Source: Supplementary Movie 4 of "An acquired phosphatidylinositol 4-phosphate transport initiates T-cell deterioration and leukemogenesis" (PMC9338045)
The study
The authors study how lipids are handled in mouse T-cells made to express human ORP4L, a lipid-binding protein that they report in adult T-cell leukaemia cells but not in normal T-cells (ORP4L knock-in, KI). They use live probes for lipids and for OSBP, a related lipid-transfer protein, and stimulate the cells with anti-CD3 antibody.

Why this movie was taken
It follows OSBP itself; companion movies follow a PI(4)P probe and a cholesterol probe in the same cell type. Living ORP4L KI T-cells carry DsRed-OSBP (red; brightness reports where the tagged protein is). Single red channel, one field, confocal, 37 °C, about 18 h after transfection. The methods give an image every 20 s, about 100 s of baseline, then 10 µg/mL anti-CD3; the frames shown carry no clock, scale bar or mark for the addition, and it is unsure whether each movie frame is one 20 s step. The authors measured signal at the cell edge (plasma membrane) and at the Golgi.

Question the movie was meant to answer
Where is OSBP in these cells, and does its distribution or brightness change over time around stimulation?

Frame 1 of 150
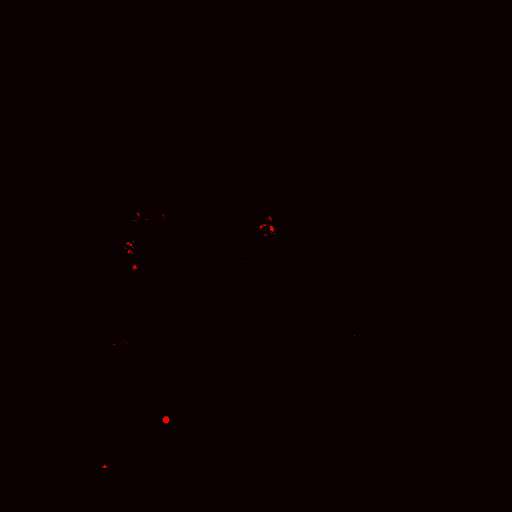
OSBP moves lipids where the ER lies close to other membranes. In other cell types its PH domain binds PI(4)P and Arf1 on the trans-Golgi, while its FFAT motif holds the ER proteins VAP-A and VAP-B. It carries cholesterol from ER to Golgi and PI(4)P back, where Sac1 hydrolyses it, so OSBP tends to sit where PI(4)P is available and also consumes it. These T-cells also contain ORP4L, a relative that in leukaemic T-cells assembles CD3ε, Gαq/11 and PLCβ3 into one signalling complex (PMC5025801). Anti-CD3 should therefore activate phospholipase C and draw on plasma-membrane phosphoinositides; the test is whether OSBP then relocates or changes in amount on a membrane.

At the start, taken to be baseline, DsRed-OSBP is concentrated inside a few cells, with no continuous rim marking a plasma membrane. In the clearest cell it forms several patches around a dark centre, and a neighbouring group holds smaller, fainter clusters. This fits OSBP on a fragmented or curved Golgi, though without a Golgi marker endosomes or DsRed aggregates remain possible. The compact, evenly bright round body lying apart from them is only about half as wide as the clearest cell's patch group, so it is more likely a single inclusion, such as an aggregate or endosome, than a whole cell. Most of the field is dark, so unlabelled cells and dim cytosolic OSBP would go unseen.

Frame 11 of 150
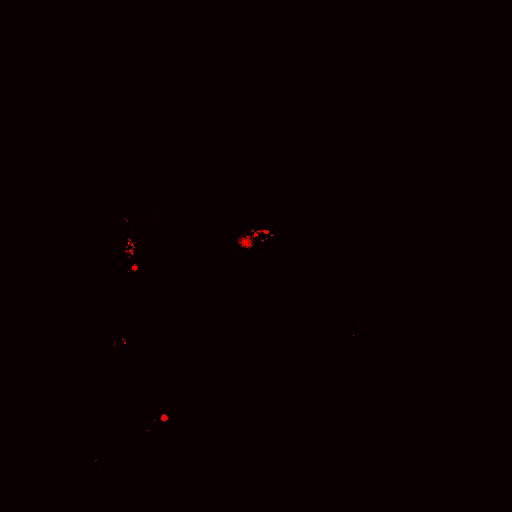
DsRed-OSBP stays on internal patches in the clearest cell, where they now form an arc rather than a ring, as a Golgi ribbon would look if it were reshaped or cut at another level. No signal outlines a cell edge, so there is no sign yet of OSBP moving to the plasma membrane.

The new feature is a rounded, grainy mass of OSBP touching that arc. It is absent through frame 6, present all at once at frame 7, weaker at 8–9 and dense from 10 to 11. Its even texture resembles cytosolic or finely dispersed protein more than Golgi cisternae. It abuts the arc and is no bigger than it, so it is probably another part of the same cell's OSBP-bearing membranes, either entering the plane or newly binding OSBP.

The change is shared: the labelled structures dim over frames 2–6, then the left group's patches and compact body also jump to several-fold more signal between frames 6 and 7, and specks brighten elsewhere, while faint spots above the left group vanish. If frames are 20 s apart, the 100 s baseline ends at exactly this step. Anti-CD3 could act this fast, but touching the dish would also shift focus, and so abrupt a gain in separate cells fits a focus shift better than OSBP recruitment.

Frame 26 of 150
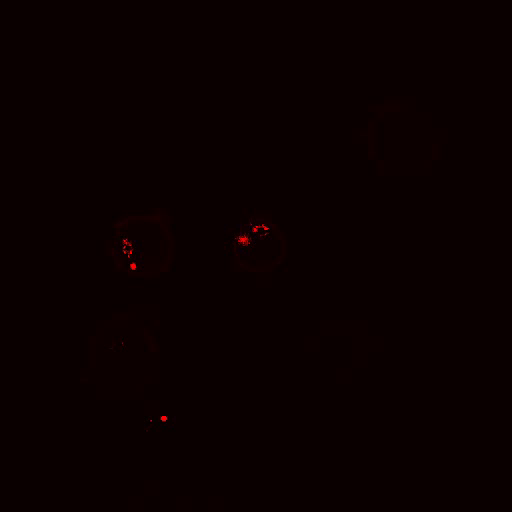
OSBP stays on its internal membranes, and a faint signal at the cell edge can now be seen, so some of the protein is at or just beneath the plasma membrane. By frame 26 a thin, nearly circular rim surrounds the clearest cell, and fainter outlines mark several others, including some with little or no internal OSBP. Every outline appears in the same single frame, after empty blocks at frames 24–25, which is how video compression would reveal a signal too weak to be stored before. This is therefore not the moment OSBP arrives, and the onset cannot be timed. OSBP bound to plasma-membrane lipids, OSBP at ER contacts there, or background fluorescence could all give such a rim; in HEK293 cells the isolated OSBP PH domain labels the Golgi rather than the plasma membrane unless helped by a second membrane anchor (PMC6567041).

The arc and the grainy mass lie inside one outline. Both are small and off-centre, as expected for a Golgi beside a T-cell's large nucleus. The left neighbour's patches and compact body persist, so OSBP has not left wholesale. The grainy mass collapsed at frame 17, was gone by 19 and returned at 25–26 in the same place, more likely passing through focus than repeatedly releasing OSBP.

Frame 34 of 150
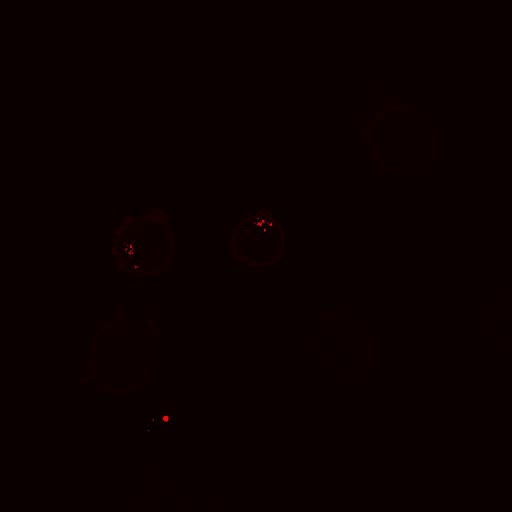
OSBP is now more evident at the cell edge while its internal pools shrink, the pattern expected if some protein moves from Golgi to plasma membrane or ER contacts there. The clearest cell's rim sharpens by frames 33–34, and its left neighbour shows a more continuous outline with small protrusions. That neighbour's patches and compact body fade gradually, whereas the isolated bright body barely changes, which argues against general bleaching, though it may be saturated.

Transfer is still unproven. Rims also sharpen in cells without visible internal OSBP, so a shared focal change toward the cell equator, or background fluorescence, could contribute. The grainy mass stays strong through frame 31, then is nearly gone by 33 and absent at 34; this second disappearance again favours movement out of focus over release. The Golgi-like arc persists but breaks into separate spots, so part of the OSBP remains on internal membranes, where PI(4)P probably still holds it.

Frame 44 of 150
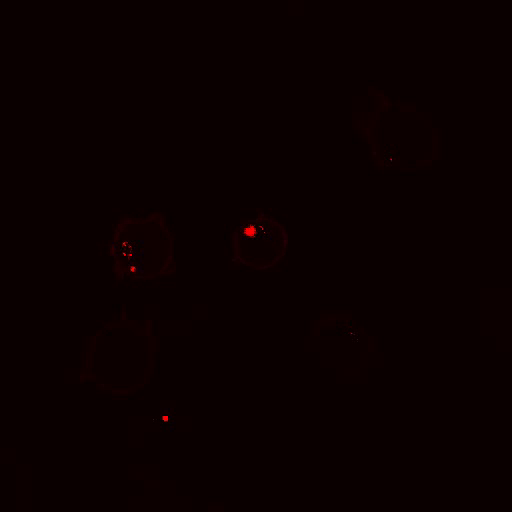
OSBP stays on both the internal membranes and the faint cell edge, and the internal pool is not draining steadily. The left neighbour's patches and compact body, weakest around frames 36–37, recover from frame 39, and by frame 44 the patches form a small ring of spots like a Golgi cut across. The rim persists throughout, so my earlier pattern of internal loss with edge gain no longer holds; the fade was probably these structures drifting in depth, though OSBP rebinding as Golgi PI(4)P is replenished would look similar.

In the clearest cell, the dense mass shows briefly as a small patch at frame 39, is absent at 41–42, then is large and bright at 44, while the arc beside it shrinks to a few spots. OSBP might be gathering from arc to mass, but the abrupt, repeated returns favour a mobile Golgi region, endosome or aggregate crossing the plane. Tiny spots also appear in two dim cells, perhaps for the same reason.

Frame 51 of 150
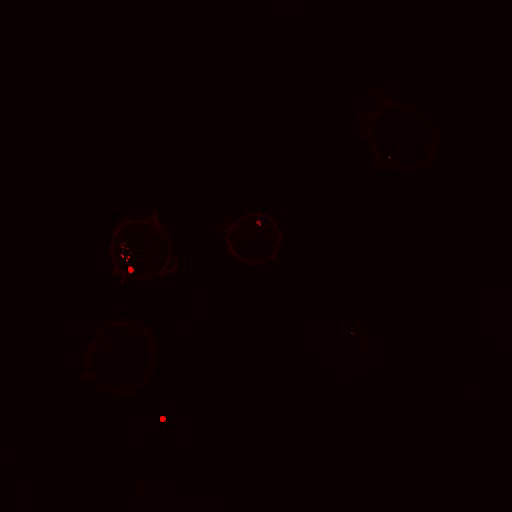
OSBP changes in opposite directions inside two neighbouring cells, which argues against one synchronous release from, or recruitment to, internal membranes. In the clearest cell the dense mass is bright through frame 45, collapses to dim grains at 46–47, and by 49 only a small cluster remains near the cell edge. Allowing for the cell's slight shift, this cluster sits about where the Golgi-like arc was, so the arc probably persists while the mass again leaves the plane. In the left neighbour, meanwhile, the compact body grows larger and brighter by 47 and stays so, as the ring of patches loosens into scattered spots.

The edge signal does not respond to either change: in both cells the rim keeps nearly the same average brightness from frame 44 to 51. OSBP lost from the clearest cell's interior therefore has not visibly gone to its plasma membrane. What changes at the surface is shape. The left neighbour sharpens its outline into pointed protrusions, and the clearest cell gains local bright points along its rim, most visible at frame 49. Membrane folding, which packs more membrane into each pixel, can brighten such points without new OSBP binding.

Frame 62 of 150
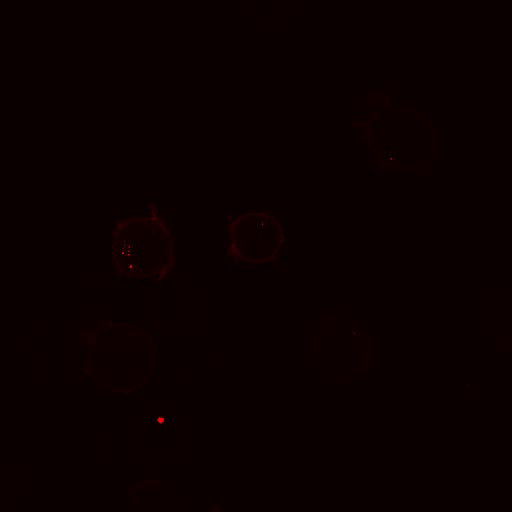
OSBP now shifts the same way in both well-labelled cells, with less on internal structures and more at the cell edge, as expected if protein leaves the Golgi and some reaches the plasma membrane or ER contacts there. In the left neighbour, the compact body shrinks stepwise from frame 55 to a small spot by 62, while the Golgi-like patches thin into separate puncta but keep their place. The clearest cell's cluster briefly enlarges at frame 53, then dwindles to a speck. Both rims brighten by about 40–50% and become more continuous, with local thickenings, and the left cell extends a longer protrusion.

The gradual, shared change fits redistribution better than the earlier abrupt disappearances did, and the outlines keep their size, so the plane has not simply moved to a wider part of the cells. A PI(4)P-rich plasma membrane is a doubtful cause: in the companion movie of the PI(4)P probe, edge signal at this stage has fallen to below a tenth of its start, although bleaching may exaggerate that fall. Outlines also emerge in poorly labelled cells, so a shared optical change remains possible. The thickenings could be folded membrane rather than OSBP recruitment.

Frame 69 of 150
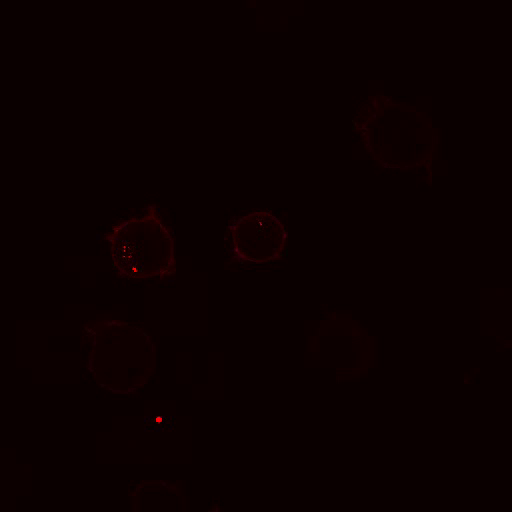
OSBP at the cell edge continues to brighten, by about a quarter, while the internal pool partly recovers, so the rim is not simply being fed by a draining Golgi. The recovery is shared. At frame 66 the left neighbour's compact body doubles in area and the clearest cell's speck enlarges, and the left cell's Golgi-like puncta keep their places and brighten by 69. The compact body remains well below its size at frame 51, and the clearest cell's speck soon shrinks again. Separate structures in two cells gaining in one frame suggests a small shift in depth more than OSBP rebinding. My frame 62 reading of a shared shift from Golgi to edge is weakened on the internal side, but the edge gain stands.

By frame 69 rims are clearer even in poorly labelled cells, while internal specks in two of them disappear around frames 63–64. Anti-CD3 would reach every cell, so a shared rise could be a response, but newly made plasma-membrane PI(4)P is not an obvious reason: in the companion PI(4)P-probe movie the edge signal is near its lowest here. The left neighbour's new pointed protrusion shows that its surface is still remodelling, and folded membrane may account for the brighter edge spots.

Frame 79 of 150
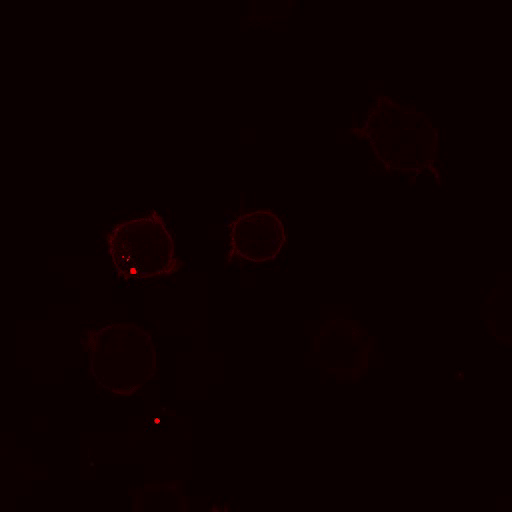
OSBP at the cell edge keeps rising slowly, by about 15% in the clearest cell and 25% in the left neighbour, while the two cells' interiors follow different courses. The clearest cell's last speck fades from about frame 72 and is gone by 77–79, leaving OSBP visible only at its periphery. In the left neighbour, the compact body and the Golgi-like puncta first brighten together until about frame 74. After that the body stays large, while the puncta lose about half their signal and dwindle from about six to two or three, mostly losing those farthest from it. OSBP could be leaving Golgi membranes as PI(4)P is consumed there, or the puncta could be merging with the body, but no fusion is visible; a tilting or drifting Golgi explains both trends.

The edge gain is smooth and does not step with either interior, and the poorly labelled cell below shares it, so its source cannot be traced to the lost puncta. The isolated body is nearly unchanged. Surface folds keep changing: the left cell's fold opposite the puncta broadens and the distant dim cell's protrusions sharpen, so these cells are still remodelling their membranes.

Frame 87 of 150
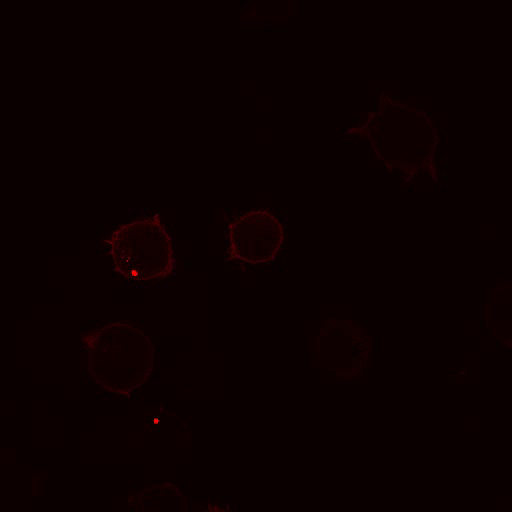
OSBP at the cell edge strengthens further, by roughly a quarter in the clearest cell and a sixth in the left neighbour, while the cell surface keeps remodelling. The left neighbour retracts its broad fold by about frame 82 and carries a thin spike on its opposite side from frame 83. The clearest cell gains fine projections and a brighter patch near its existing fold, and the dim cell below extends a fold. These probably reflect actin-driven ruffles and microvilli. Because ER rarely enters such thin projections, ER contacts alone explain their signal poorly; OSBP bound to plasma-membrane lipids, trapped cytosol or background fluorescence are alternatives.

Internally, the left cell's compact body changes little and its Golgi-like puncta flicker between about three and seven, without merging into it. This weakens the steady loss or fusion I considered at frame 79. The clearest cell regains no obvious internal OSBP, yet its rim still grows, so the new edge signal is not drawn from any internal pool visible in this plane. The dim cell below brightens in proportion while all outlines keep their size. A change common to every cell fits this, whether a response to stimulation or an optical effect.

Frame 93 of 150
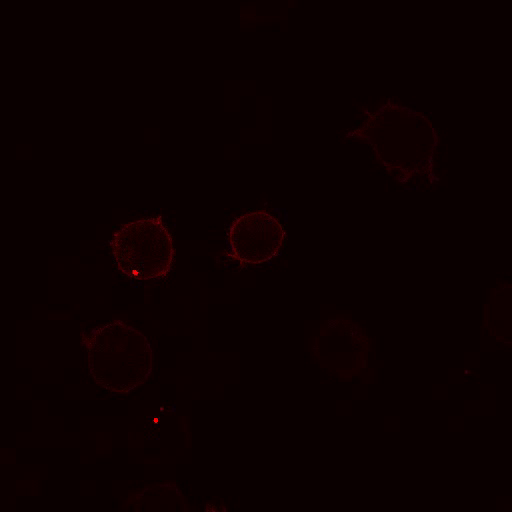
The left neighbour loses its last visible Golgi-like OSBP puncta while its edge signal rises by about a quarter, leaving the compact body and the rim as its clear OSBP sites. Three or four puncta persist through frame 89, dim at 90–91 and are essentially gone by 92–93, with only faint haze in their place. Falling Golgi PI(4)P could release OSBP to the cytosol and the cell edge, and the timing in this cell fits that. However, its rim had been rising for many frames before the puncta went, and defocused puncta would leave a similar haze. The compact body swells at 89–91, then shrinks by 93, so it shows no lasting gain from the lost puncta.

An outline too faint to see earlier now encloses the isolated body, which is therefore probably an inclusion inside a poorly labelled cell, not free debris. The body shrinks by about a fifth while a small spot beside it strengthens from frame 88, and another brightens in a distant, dim area. Signals appearing in some places and vanishing elsewhere favour some change in depth over general bleaching.

The clearest cell's rim rises only slightly. It gathers fine projections into a tapered fold, while the left cell withdraws its spike, so surface remodelling continues.

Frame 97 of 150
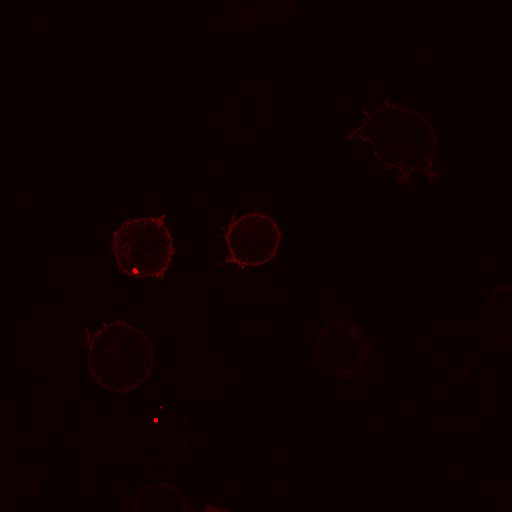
OSBP reaches its strongest edge signal so far: both well-labelled rims gain about 15% between frames 93 and 97, and the dim cell below gains about 10%. The left neighbour's Golgi-like puncta do not return, while its compact body stays bright with only minor flicker in size. Grainy haze persists where the puncta were, as expected if OSBP is now cytosolic or on finely dispersed membranes, though a Golgi lying just out of focus would look the same. Because the rim rises equally in the clearest cell, which had no puncta left to lose, the gain cannot be traced to the missing Golgi pool. The two small spots that had brightened outside the well-labelled cells dim again, which fits structures passing through the focal plane better than lasting OSBP recruitment.

The cell surface remodels quickly. The clearest cell breaks its tapered fold into several fine projections by frame 95, shortens them by 97 and shows new spikes on the side facing its neighbour, while the dim cell below narrows its fold into a spike. Actin probably drives this turnover, so brighter points on the rim may reflect membrane shape, but the gain lies along the whole outline, which local folds alone do not explain.

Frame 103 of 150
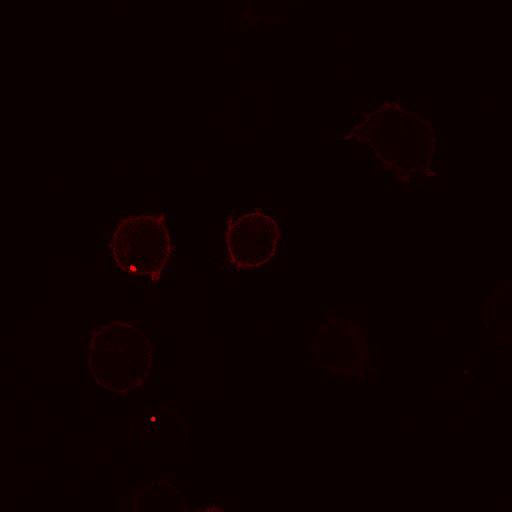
OSBP's long rise at the cell edge ends in this interval. The left neighbour's rim falls by about a fifth from frame 97 to 103, while the clearest cell's rises a little further to a maximum near 100–101 and then begins to drop. No puncta return in the left neighbour, and its compact body stays bright. The grainy haze where the puncta lay is fainter by frame 103, so OSBP leaving the edge is not yet visibly collecting on Golgi-like membranes. It could be returning to dim cytosol, or the optical conditions that favoured the rims could be changing.

The surface keeps turning over. The left neighbour pushes out a blunt knob near its compact body, growing gradually from about frame 98, while the rim between its projections becomes smoother. The clearest cell withdraws the fine projections on its lower flank by 102–103 and thickens a spike on its upper flank, and the dim cell below loses its spike. The cells probably gather membrane into a few folds through local actin assembly, so rim signal is concentrated there without needing new OSBP binding. Each cell remodels on its own schedule, which suggests local control of shape, unlike the edge brightness, which peaks at nearly the same time in every cell.

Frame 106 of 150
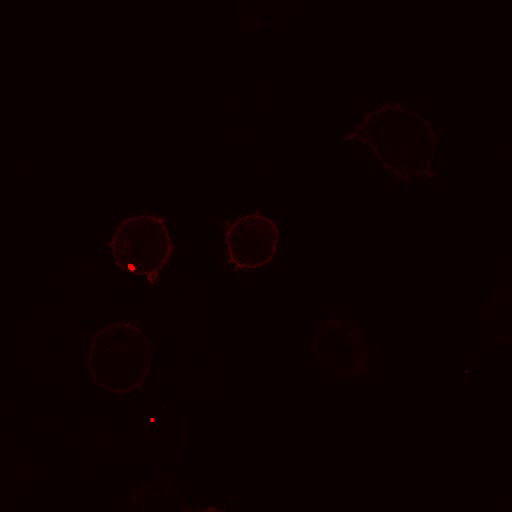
OSBP at the cell edge is now clearly falling: from frame 103 to 106 the well-labelled rims lose roughly 13–19%, and the dim cell below fades similarly. Internally nothing replaces it at the Golgi-like site, where the left neighbour shows no puncta and only faint haze. Its compact body enlarges by frames 104–106, but it has varied this much before, so OSBP gathering there cannot be told from a small shift in depth. There is no sign of continuing recruitment to the plasma membrane. Bleaching alone is an unlikely cause, because the rims had been gaining under the same imaging until a few frames earlier.

Surface remodelling continues modestly. The left neighbour keeps its knob, which becomes rounder above a narrower base, while its opposite fold shortens. The clearest cell's upper-flank spike weakens, so the thickening I noted at frame 103 was short-lived. Local actin turnover probably drives these changes; the knob could also be a small bleb, and it remains attached.

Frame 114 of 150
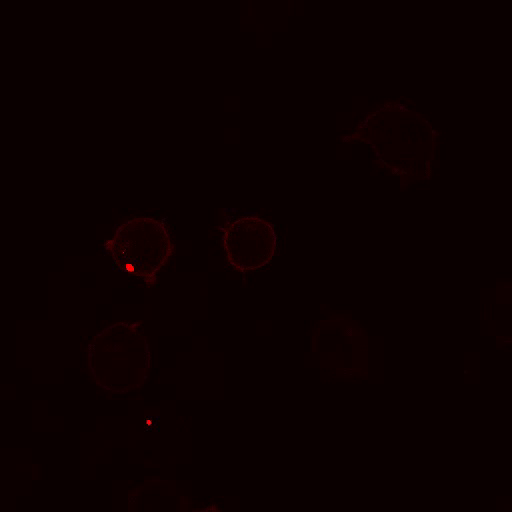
The left neighbour begins to show OSBP puncta again where its Golgi-like cluster had been. Grains emerge from the haze around frames 110–111, and a tiny distinct spot is present by 113–114. This weakens my frame 103 suggestion that OSBP had settled into a new distribution: some of that membrane probably persisted just out of focus, although OSBP could be rebinding as Golgi PI(4)P recovers. The compact body also enlarges modestly, so both internal sites gain together, as a small shift in depth would produce. The rims dim slightly by 114 in both well-labelled cells, giving no support for continuing plasma-membrane recruitment.

The surface keeps turning over, probably through local actin assembly. The left neighbour builds a second knob beside the returning spot from about frame 110, while its older knob fades and flattens. The clearest cell raises a long spike by 107, shortens it by 111 and smooths its lower flank, and the dim cell below regrows a spike from 109.

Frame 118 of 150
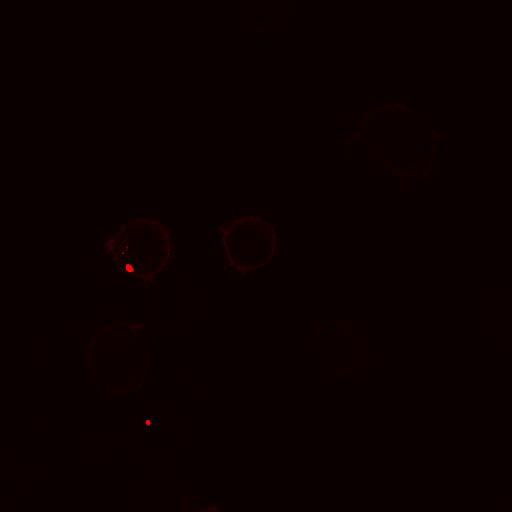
OSBP becomes clearer on the left neighbour's Golgi-like membranes: its single returning spot is joined by several grains at frames 115–116, and two or three distinct puncta remain at 118. They lie where the earlier cluster was lost, so these membranes probably persisted all along. The compact body beside them holds its size and brightness, so the puncta are not visibly gaining at its expense.

Meanwhile, rims fade in every outlined cell, slightly by 117 and more sharply at 118. Protein returning from plasma-membrane PI(4)P to a replenished Golgi could give this pairing, but the clearest cell's rim fades without any internal OSBP reappearing, and poorly labelled cells dim too. A shared focal shift away from the cell equator explains this better, with compression perhaps exaggerating the faint loss.

Surface remodelling continues: the clearest cell draws its fine upper projections into a short stub by 117–118, and the left neighbour's lower knob shrinks, though general dimming may exaggerate this.

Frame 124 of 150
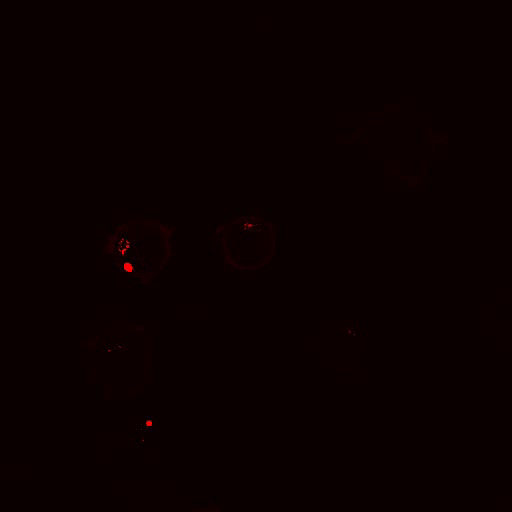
Golgi-like OSBP membranes reappear in several cells almost at once, so much of this internal pool had probably persisted out of view. Between frames 120 and 121 the left neighbour goes from two or three faint puncta to a ring of bright ones, where its cluster lay earlier. The clearest cell regains a grainy cluster under its upper edge, densest at 122 and smaller by 124. Specks also appear in the dim cell below, in a distant dim cell and beside the isolated body.

All rims weaken over this interval, most clearly by 124. OSBP moving from plasma membrane to Golgi as PI(4)P rises there could give this pairing, but synchrony within one frame, reaching even poorly labelled cells, points to a focal jump for the internal gain. The losses I described at frames 79 and 93 therefore need not mean PI(4)P depletion. The rims behave differently: they decline smoothly through frames 120–121 with no matching step, and the well-labelled outlines barely change in size. The jump therefore does not by itself account for the edge signal's fall. The compact body enlarges by about a third at frame 121, as other internal structures do.

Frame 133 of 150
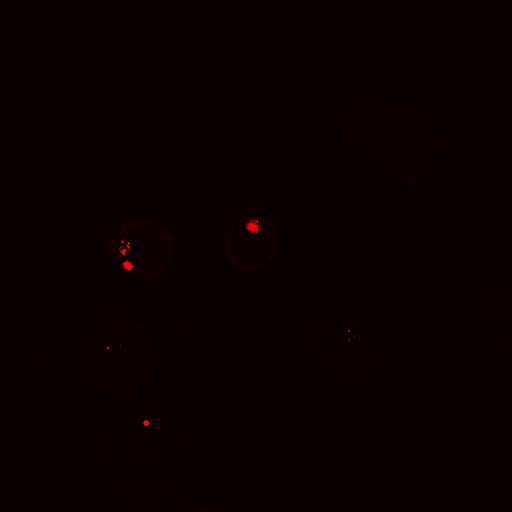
The clearest cell regains a large internal OSBP pool: its small grainy cluster enlarges at frame 125, wavers through 129, then grows into a dense mass with a granular fringe by 131–133. Its texture resembles the mass that came and went before frame 46, so that structure probably survived out of view. OSBP could also be binding there again as PI(4)P rises on Golgi membranes. However, this cell's outline narrows by about a tenth and loses its side projections, as a section farther from its equator would, so movement in depth remains the simpler reading.

The left neighbour gains OSBP too, though far less. Its Golgi-like ring, reshaped into fewer, more joined patches, carries about 40% more signal by 133 than at 124, while its compact body holds steady. Both cells therefore change in the same direction but by very different amounts, so a shared drift toward these membranes, or a modest return of OSBP to them, could underlie both, with extra movement of the clearest cell's structure. Rims fade a little further without a step matching the mass's growth, so there is no visible transfer from the edge. Specks in the dim cells merely flicker.

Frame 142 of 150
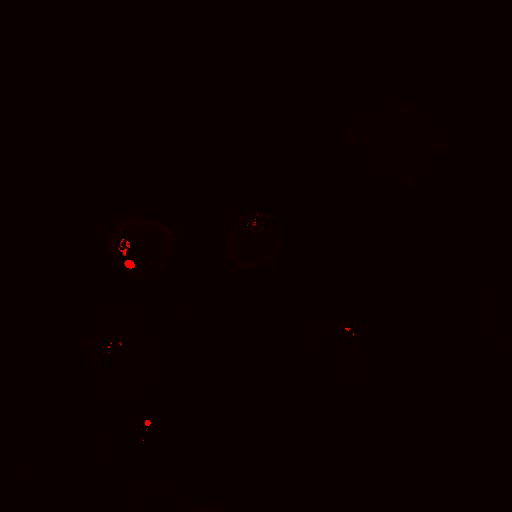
The clearest cell does not keep its large OSBP pool: the dense mass shrinks at frame 136, is scattered grains by 137, returns large and bright at 139, then falls back to faint grains by 142. Release and full rebinding through a PI(4)P cycle would have to repeat within a few frames, so a mobile Golgi region or endosome crossing the plane remains likelier. The gain I described at frame 133 was therefore probably not lasting recruitment. The cell's rim stays faint and does not brighten when the mass disappears, so no transfer to the plasma membrane is visible.

The left neighbour follows none of these swings and instead keeps gaining OSBP. Its Golgi-like puncta join into a more continuous ring with about half as much signal again by 142 as at 133, and its compact body enlarges slightly at 141–142. A field-wide focus jump is therefore not the cause of the clearest cell's swings. Specks also persist or strengthen in both dim cells, and fine ones appear beside the isolated body. Slow drift deeper into these structures could explain these gains, although OSBP binding to Golgi PI(4)P is possible.

